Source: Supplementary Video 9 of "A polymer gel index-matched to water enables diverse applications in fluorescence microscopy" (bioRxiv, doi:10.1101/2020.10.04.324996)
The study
The authors test BIO-133, a UV-curable polymer with a refractive index close to that of water, as a material for growing, holding and imaging living cells, fly tissue and C. elegans, including during chemical or light stimulation.

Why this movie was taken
It is a drug test on live human U2OS cells grown in BIO-133-bottomed wells. The cells express mEmerald-Tomm20, which marks the outer mitochondrial membrane (shown in white). Left: a cell in a well that receives 0.05 mM CCCP, an inhibitor of oxidative phosphorylation. Right: a control cell in a separate well, kept in imaging medium. Both start in imaging medium; the drug flow is opened on the left about 10 min after imaging starts and takes about 60 s to be induced; labels name the solution. Images are maximum intensity projections of deconvolved dual-view light-sheet (diSPIM) volumes, corrected for drift and bleaching, viewed in the plane of the BIO-133 layer (x', y). One volume every 60 s; printed clock 0 to 90 min. Scale bar 10 µm.

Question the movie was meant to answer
Does exposure to CCCP affect the mitochondria, compared with the untreated cell, and if so how and when?

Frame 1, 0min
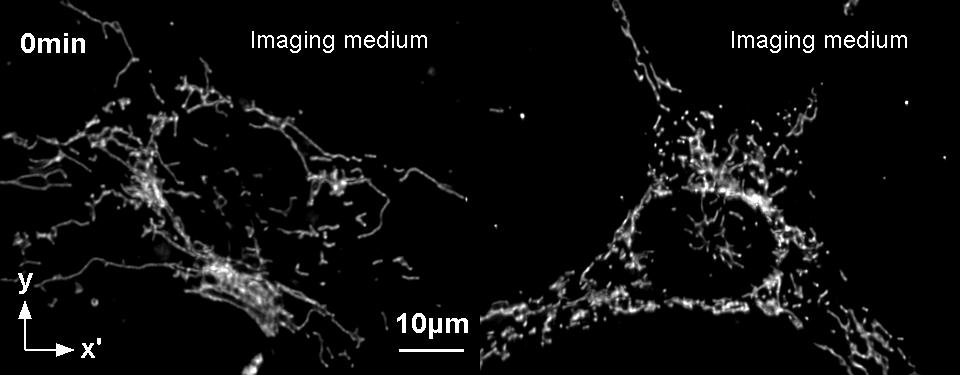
Each U2OS cell keeps its mitochondria as a changing population of tubules, joined by fusion (mitofusins and OPA1) and cut by Drp1-driven fission, while microtubule motors spread them through the cytoplasm. Tomm20, an import receptor in the outer membrane, outlines these organelles, so it reports their shape and position but not their membrane potential or ATP output. Inside, the respiratory chain normally pumps protons across the inner membrane to drive ATP synthesis. CCCP carries protons back across and collapses that gradient; in other cells this activates OMA1, which cleaves OPA1 and blocks inner-membrane fusion, so fission wins and the network breaks up. The experiment asks whether, and how fast, that happens here.

Both cells are still undrugged. The cell to be treated holds long, thin, partly branched tubules that reach far into its periphery, with dense bundles probably beside the nucleus. The control cell crowds mitochondria around a large dark area, most likely the nucleus, with a few branched tubules projected over it from above or below. It already has many short rods and dots among its tubules, so its baseline is more fragmented. Each cell is therefore best judged against its own start, and dots alone will not prove a drug effect.

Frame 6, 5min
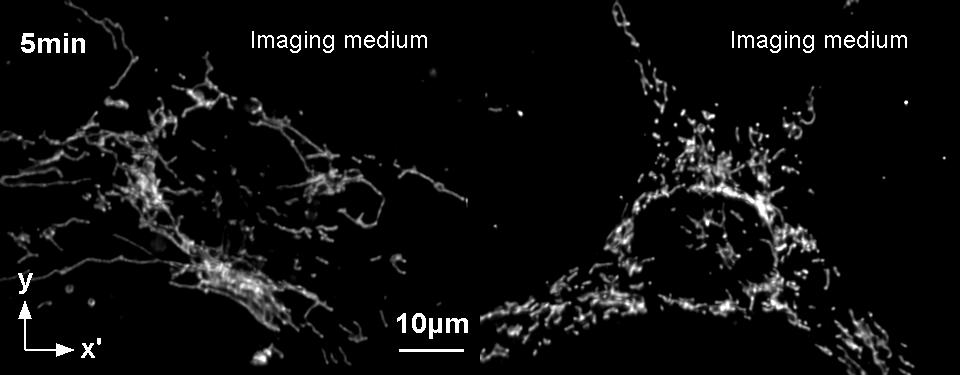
Both cells are still in plain medium and keep remodelling their mitochondria without changing the overall balance between tubules and fragments. In the control cell, the mass beside the nucleus sends out thin tubules that come and go within a minute or two. Around 3 to 4 min, one spans from the nuclear rim to the small cluster lying over or under the nucleus, and it has shortened again by 5 min. Such tubules are probably pulled along microtubules by kinesin, as known in other cells. Whether they fuse with the cluster or only cross it cannot be told from a projection with one volume per minute.

The cell to be treated keeps its long peripheral tubules, which bend and shift while one free end curls toward a loop. Its dense bundles also stay in place. Five minutes of imaging has therefore not visibly fragmented this network, so this movement is the baseline for judging CCCP.

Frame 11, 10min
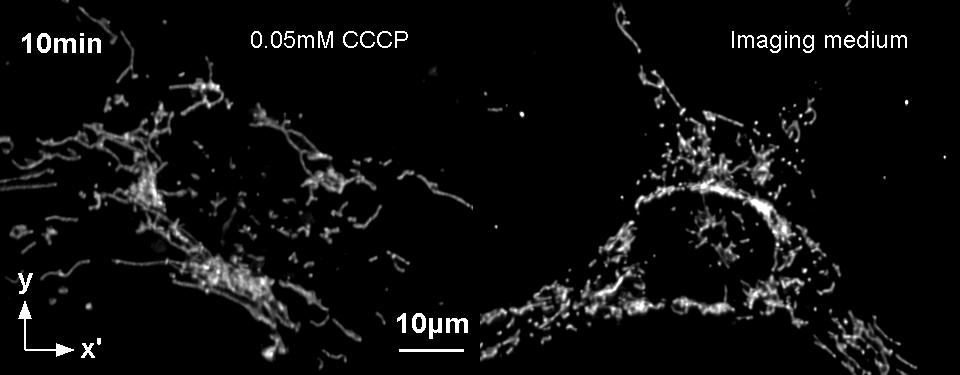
The cell to be treated begins losing its longest tubules before CCCP is labelled. From about 7 min, the curled peripheral tubule is reduced to short arcs and the long tubule running out from the lower dense bundle separates into pieces, with a clear gap by 10 min. Fission probably cuts them, although a segment moving or thinning below detection could look similar. The dense bundles and several long peripheral tubules persist. With the label changing only at 10 min and flow taking about a minute to establish, these breaks are best counted as baseline turnover or perhaps mild handling or light stress. The earlier stable baseline needs that revision, and later fragmentation must exceed it.

The control cell keeps its mixed population but also forms longer elements, including a straight tubule above the nucleus by 9 to 10 min. A thin strand between the nuclear rim and the cluster projected over the nucleus is visible from 8 to 10 min, so some such tubules last longer than I suggested.

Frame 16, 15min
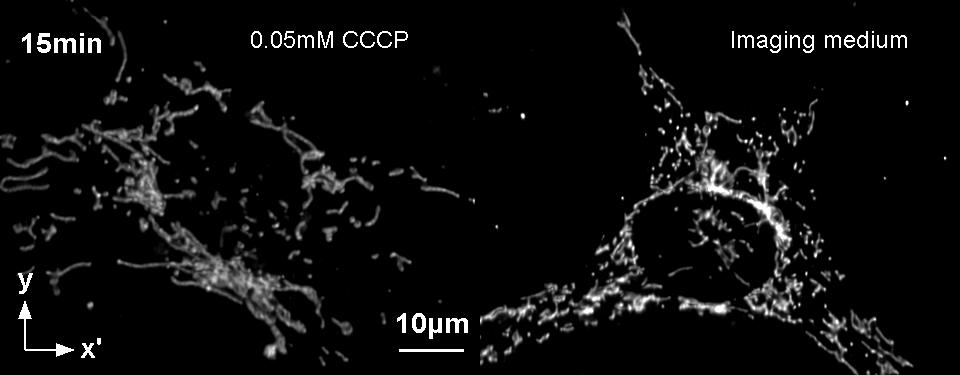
CCCP's first visible effect is a loss of motion, within about a minute of its expected arrival. Before the drug, small isolated mitochondria in both cells shifted by a median of just under 0.3 µm per minute. From 11 min those in the treated cell slow to about 0.2 µm, while the control's pace continues. Collapse of the proton gradient and falling ATP could stall the motors this quickly, but Tomm20 reports neither.

Treated mitochondria also begin to shorten and thicken. An isolated tubule beyond the lower dense bundle draws in from 7.5 µm at 9 min to 4.1 µm at 11 min and gathers into a bulb, with little change in its projected area and no visible division. In other cells, CCCP shortens single mitochondria into spheroids within minutes, even without Drp1 (PMC5762872). Apparent tubule width rises from about 0.70 to 0.85 µm. A slight softening of all outlines at 10 to 11 min may be optical and could explain only part of this. The number of separate pieces barely changes, so fission is not yet dominant. Two parallel tubules at the cell's left edge now appear joined at their tips into a hairpin, by fusion or overlap.

The control cell keeps remodelling. A tubule reaches over the nucleus from its lower margin at 13 to 14 min and lies there as a separate rod by 15 min, probably after fission. The strand to the nuclear cluster has gone.

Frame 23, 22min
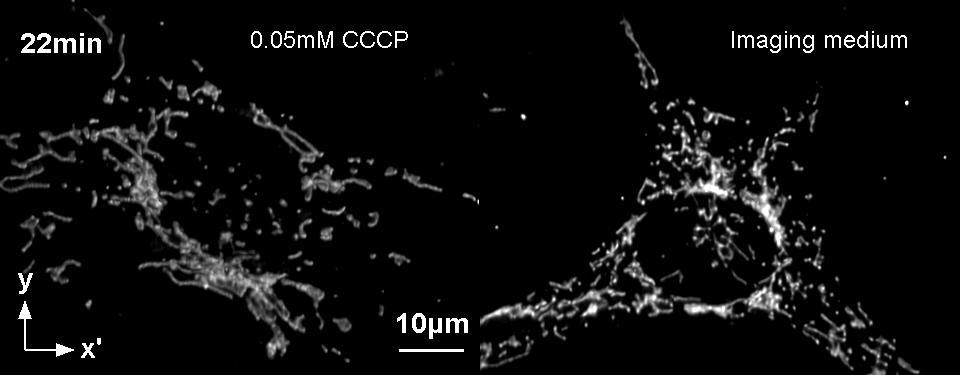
The mitochondria in the CCCP cell are now shortening almost in place, about 11 min after the drug should have arrived. The long tubule leaving the lower dense bundle draws back by about 3 µm, its detached outer piece gathers into a compact body, and the bulbed tubule beyond the bundle keeps losing its tail. Several peripheral tubules are reduced to arcs and dots. The count of separate pieces stays near 85, so much of the lost length reflects tubules contracting along their axis and widening, with only some fission. Blocked fusion, perhaps through OPA1 cleavage, could keep any cuts from being repaired. The bundles, the left-edge hairpin and several long tubules survive, so the network has not collapsed.

Movement has fallen further: isolated pieces shift by about 0.15 µm per minute, half their pace before the drug and less than the control's. Because both cells started at similar speeds, impaired transport is a better explanation than a naturally still network.

The control cell rearranges faster: its upper-left perinuclear strand breaks from about 17 min, the cluster over the nucleus opens into loops, and thin strands reach it again from the rim by 22 min. Breaks therefore occur without drug, but there they accompany new extensions and no clear net shortening.

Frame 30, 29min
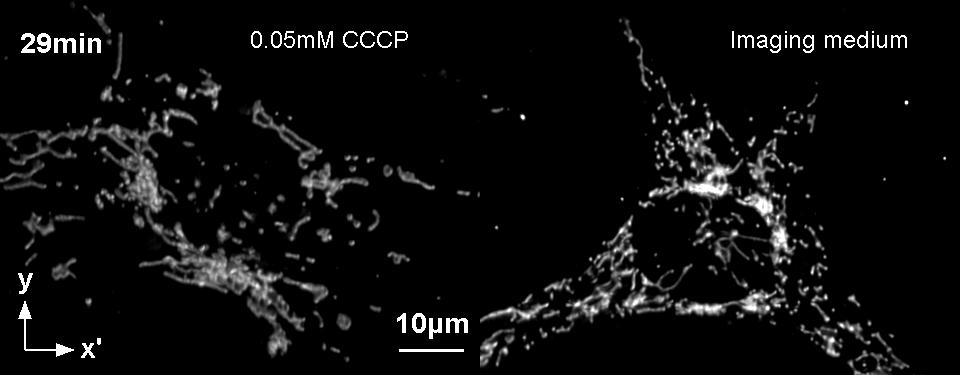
About 18 min after CCCP should have arrived, the treated mitochondria are changing shape more than position. Many small pieces between the bundles stay put and become rounder, a few with a dark centre. The bulbed tubule beyond the lower dense bundle has drawn in its last tail and is a single round body about 2.8 µm across by 25 min. Such rings need not be swollen spheres: electron microscopy of other CCCP-treated cells showed mostly indented, cup-like spheroids with normal cristae and no typical matrix swelling (PMC5762872). The dense bundles look more beaded, though overlap hides individual organelles. Breakage has not accelerated: long, branched tubules persist at the cell's left edge, where the hairpin opens at its tip by 29 min, and the paired tubules at its upper margin remain. Some motion survives, as a few tubules briefly extend or touch at the left edge.

The control cell keeps making and breaking long connections. Mitochondria bridge the gap along the left nuclear margin by 26 to 27 min, then part again by 29 min. A forked tubule extends over the nucleus from its lower left, and a thin strand from the right rim reaches the central cluster by 29 min. The treated cell shows little such renewal, although it moved as much as the control before the drug, which strengthens the case for impaired transport.

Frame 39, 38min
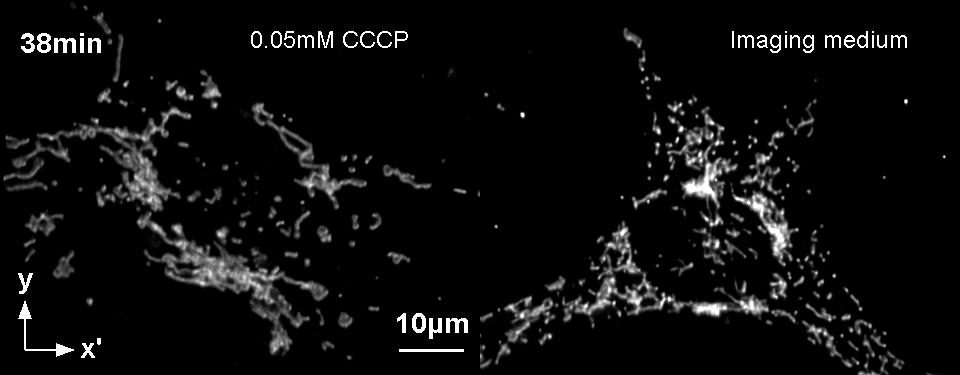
The treated mitochondria remain nearly immobile, about 27 min after CCCP should have arrived. The rounded pieces between the bundles stay almost where they were at 29 min, several as small rings. The left-edge hairpin has come apart into two separate tubules, while the paired tubules along the cell's upper margin persist as a slender loop. Some tubule ends look bulbous, consistent with continued local rounding and widening. Only a few links thin or part, notably near the gap between the two dense bundles, and one branch at the left edge comes to touch the tubule above it from about 34 min, by fusion or overlap. Lost ATP could stall both motors and the GTP-dependent fission and fusion machinery, but Tomm20 cannot test this.

The control cell breaks up its looped cluster over the nucleus into short rods by about 34 to 36 min, and its forked lower-left tubule shrinks to a detached fragment. It also still sends out thin tubules: one crosses the left nuclear gap at 35 min and is gone by 38 min, when others extend down from the upper mass. My earlier view that control breakage brings no net shortening no longer holds for this region, so reduced movement and rounding distinguish CCCP better than fragmentation alone.

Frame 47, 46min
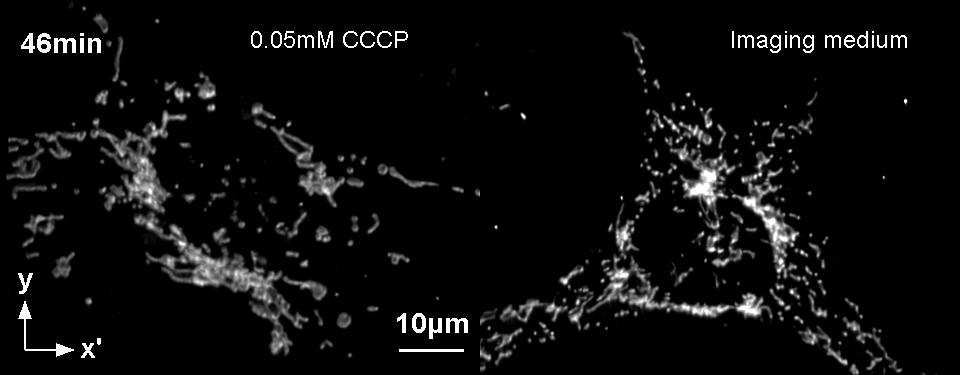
About 35 min after CCCP should have arrived, the treated network is breaking slowly at weak points rather than collapsing. The long tubule at the cell's left edge separates from the tubules above the upper bundle, a small end piece breaks off the paired tubules along the upper margin, and the arm beside their base becomes a short detached rod. The branch above the upper bundle stays attached. The paired tubules, dense bundles and rounded pieces stay nearly in place. One tubule toward the right periphery straightens and lengthens, so movement is not wholly abolished, and "nearly immobile" should not be read as complete arrest. Residual fission, or passive thinning of stressed tubules, could cause these breaks; glycolytic ATP may sustain some of this activity.

The control cell still renews connections within minutes. A tubule rises from the lower nuclear margin at 39 min and soon retracts; another extends from the lower left at 43 min and is a separate rod by 45 min, probably after fission. By 46 min a thin tubule extends up the left nuclear margin. This contrast again points to lost dynamics as the clearest drug effect.

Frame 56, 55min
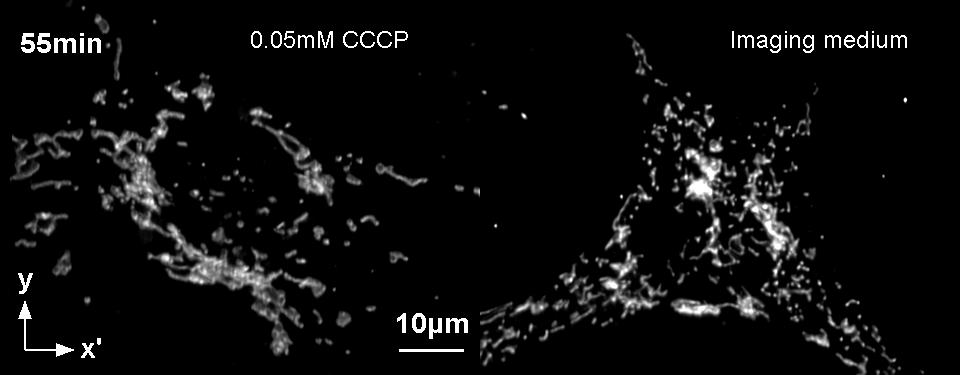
About 44 min after CCCP should have arrived, the treated mitochondria keep nearly the same layout as at 46 min, so most remodelling has stalled: isolated pieces now shift by only about 0.1 µm per minute, against 0.2 to 0.3 µm in the control. The paired tubules at the upper margin, the dense bundles and scattered rounded pieces stay close to where they were, while tubules look knobbly along their length and the gap beside the upper-left bundle remains. The right peripheral tubule, which had lengthened earlier, is now slightly shorter. Loss of fusion and motor activity together would leave such a network: partly cut, but unable to rejoin or redistribute. Surviving tubules show that depolarization, if complete, need not fragment everything.

The control cell reorganizes within the same minutes. Its left nuclear margin is bridged at 49 to 50 min, parts by 52, and sends a tubule upward again by 54. Thin strands from the mass above the nucleus meet the central cluster, forming a column that persists to 55 min, perhaps by fusion or just overlap. The bundle along the lower margin separates from its left neighbour, rejoins or overlaps it at 54, then separates again.

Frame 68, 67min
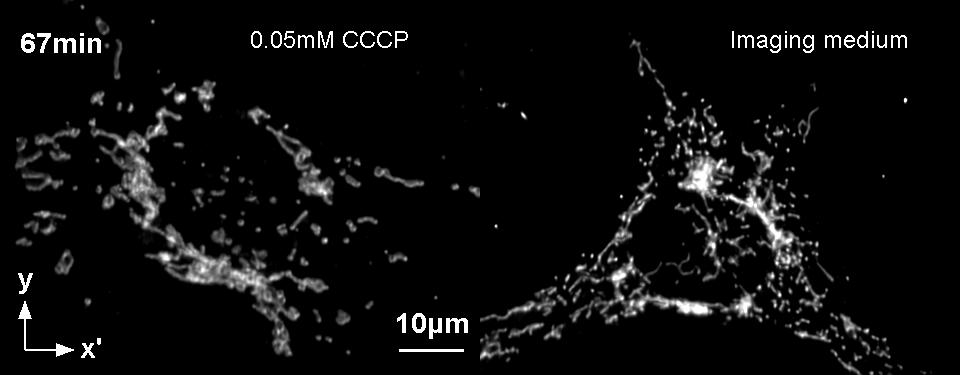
About 56 min after CCCP should have arrived, the treated mitochondria still hold nearly the same layout, with slow attrition at the edges. Elements at the cell's left edge become shorter and thicker, although drift correction also moves the outermost 2 µm there out of view, and a small ring-like branched piece below them comes apart. Rejoining is rare but not absent: two neighbouring left-edge tubules meet to form a narrow fork by 57 min that holds to 67 min, through fusion or lasting contact. The paired tubules at the upper margin, the right peripheral tubule and the dense bundles remain. Several tubules and rounded bodies look hollow, with Tomm20 outlining both sides, consistent with widening or an indented shape. Residual fission or passive thinning could explain the breaks.

The control cell instead gains links around its nucleus. Its lower-margin bundle joins its left neighbour by 57 min, a bridge from the upper mass to the right nuclear margin appears by 59 and thickens by 67, and the left margin fills in. Fusion or alignment along microtubules could produce this. The change is local, because the number of separate pieces across the cell hardly alters. Turnover continues: the column over the nucleus thins and parts around 61 to 63 min, then a strand re-forms, while a loop at the lower left, clear at 65 min, is lost by 67.

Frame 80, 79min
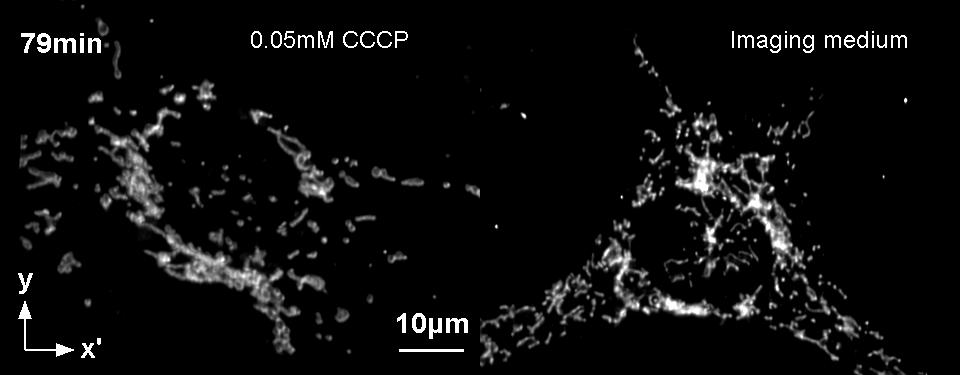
About 68 min after CCCP should have arrived, the treated mitochondria remain almost fixed, but slow breakage now reaches the right peripheral tubule. By about 72 min it has separated into a small ring with a short tail and a short rod that stay in line, as expected if fission or passive thinning cut it and little transport moved the pieces apart. An elongated hollow body near the lower left contracts into a compact, knobbly one, another case of shortening without division. The paired tubules at the upper margin and the dense bundles persist, and a thin tubule still links the two bundles.

The control cell undoes some of its recent links, so that local lengthening was a passing phase. Its left nuclear margin opens from 69 min, is bridged again at about 75 to 76, and leaves a wide gap by 77 to 79, while long tubules in its lower-left arm give way to short, branched pieces between 77 and 79 min. Meanwhile, the thick bridge above the nucleus loosens into a mesh of thin tubules. Ongoing fission, fusion and transport probably drive this. Counted over the whole cell, the pieces are about as numerous as before, and more numerous than in the CCCP cell, so fragment number alone separates the cells poorly; lost motion and thickened, hollow shapes remain the better CCCP signature.

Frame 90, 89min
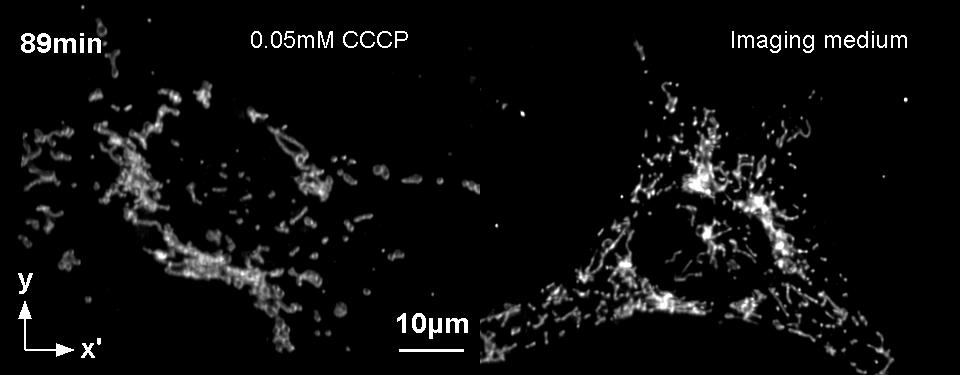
About 78 min after CCCP should have arrived, the treated mitochondria remain thick and largely stationary. The paired tubules at the upper margin, hollow bodies and scattered fragments hold their places. The two pieces of the right peripheral tubule still lie in line, but the ring draws in its tail by about 85 min and the rod becomes shorter and fatter, so contraction continues after cutting and without another break. The thin tubule between the two dense bundles stays continuous and bends slowly, so surviving links can last.

The control cell still remodels within minutes. Mitochondria refill its left nuclear margin by 82 to 84 min, then thin to scattered pieces; the mesh above the nucleus forms a loop and breaks apart by 89 min. Longer tubules return to the lower-left arm around 82 to 86 min before shortening again, so its fragmentation at 79 min was partly reversible.

CCCP therefore appears to stop most motion within minutes and then to shorten, round and thicken the mitochondria gradually, with slow breakage rather than abrupt collapse. Failed ATP supply and fusion probably contribute, but one cell per condition and Tomm20 alone cannot establish the mechanism.

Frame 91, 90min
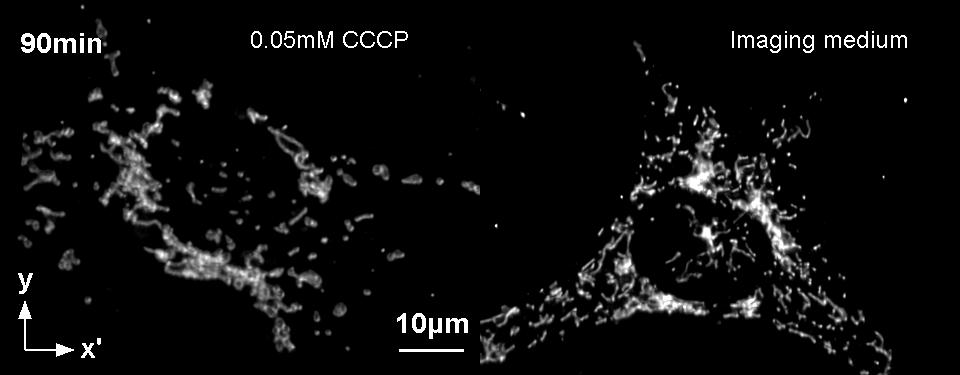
Within this single minute, about 79 min after CCCP should have arrived, the treated mitochondria hold their places. The paired tubules at the upper margin, hollow bodies and dense bundles are essentially unchanged, and the ring and rod at the right periphery still lie in line, so any remaining breakage or rounding is too slow to see here.

The control cell remodels clearly in the same minute. Over its nucleus, a wavy tubule straightens into a short rod, and a bent tubule above the central cluster appears to leave a small piece behind, probably by fission. Beside the cluster, a tubule gains a downward arm and becomes forked, while a thin, straight tubule now projects inward from the right nuclear margin. Two neighbouring tubules below now touch, through fusion or overlap in projection. Motors, fission and fusion probably all contribute.

Both cells were imaged at the same rate and moved at similar speeds before the drug, so this contrast supports lost dynamics as CCCP's clearest effect, although it rests on one cell per condition.

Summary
U2OS mitochondria are remodelled by fusion, fission and transport along microtubules. Tomm20 reports the organelles' outline, not their membrane potential. At 0 min the cell to be treated held long, thin tubules, and the control already mixed tubules with many dots; small isolated mitochondria moved at similar speeds in both, just under 0.3 µm per minute. From about 7 min, before the CCCP label, the first cell's longest tubules began to break. Within about a minute of the drug's expected arrival (11 to 12 min) its mitochondria slowed abruptly, to about 0.15 µm per minute by 15 to 30 min and 0.1 µm from about 48 min. They also shortened, thickened and rounded, some into hollow bodies by 25 to 38 min, while the number of separate pieces stayed near 80. Slow breakage continued, including the right peripheral tubule by about 72 min, with rare rejoining. CCCP probably removed the proton gradient, limiting fusion and draining ATP. The control kept thin mitochondria and its pace, repeatedly opening and closing links along its nuclear margin.

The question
Yes, CCCP exposure is followed by a clear change in the mitochondria. Compared with its own start, the treated cell loses motion within about a minute (11 to 12 min), then changes shape over tens of minutes: apparent tubule width rises from about 0.70 µm to 0.85 µm by 15 min and 0.95 µm at the end, and total tubule length falls by roughly 40%. The control keeps its width (about 0.67 µm) and motion while its piece count rises slightly, so thickening, shortening and lost motion separate the cells better than fragment number. The onset of breakage is less certain, because it began near 7 min, before the label, and part of the first thickening may be optical. One cell per condition, different starting networks and no described vehicle-flow control prevent a firm claim about cause.

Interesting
First, treated mitochondria shorten and widen with little division. One isolated tubule contracts from 7.5 µm (9 min) to a round body 2.8 µm across (25 min) at nearly constant projected area. In other cells CCCP does this without fission, and the apparent rings are mostly indented spheroids rather than swollen ones (PMC5762872). I am fairly confident of the shortening, not its cause. Drp1 knockout, a matrix marker and electron microscopy would test it.

Second, dense bundles and the paired tubules at the upper margin outlast many thin peripheral tubules. Crowding might protect them or merely hide breaks, and the periphery may have less local ATP. My confidence is low to moderate. Super-resolution imaging, photoactivated matrix GFP to test continuity, and local ATP sensors would help.

Third, movement stalls at once while shape change and residual breakage go on for over an hour, as when the right peripheral tubule leaves a ring and rod in line. Motors may fail before fission, or stressed tubules may part passively. My confidence in the stall is high for this cell, in the explanation low. ATP imaging, microtubule imaging, vehicle flow and CCCP washout could distinguish these.

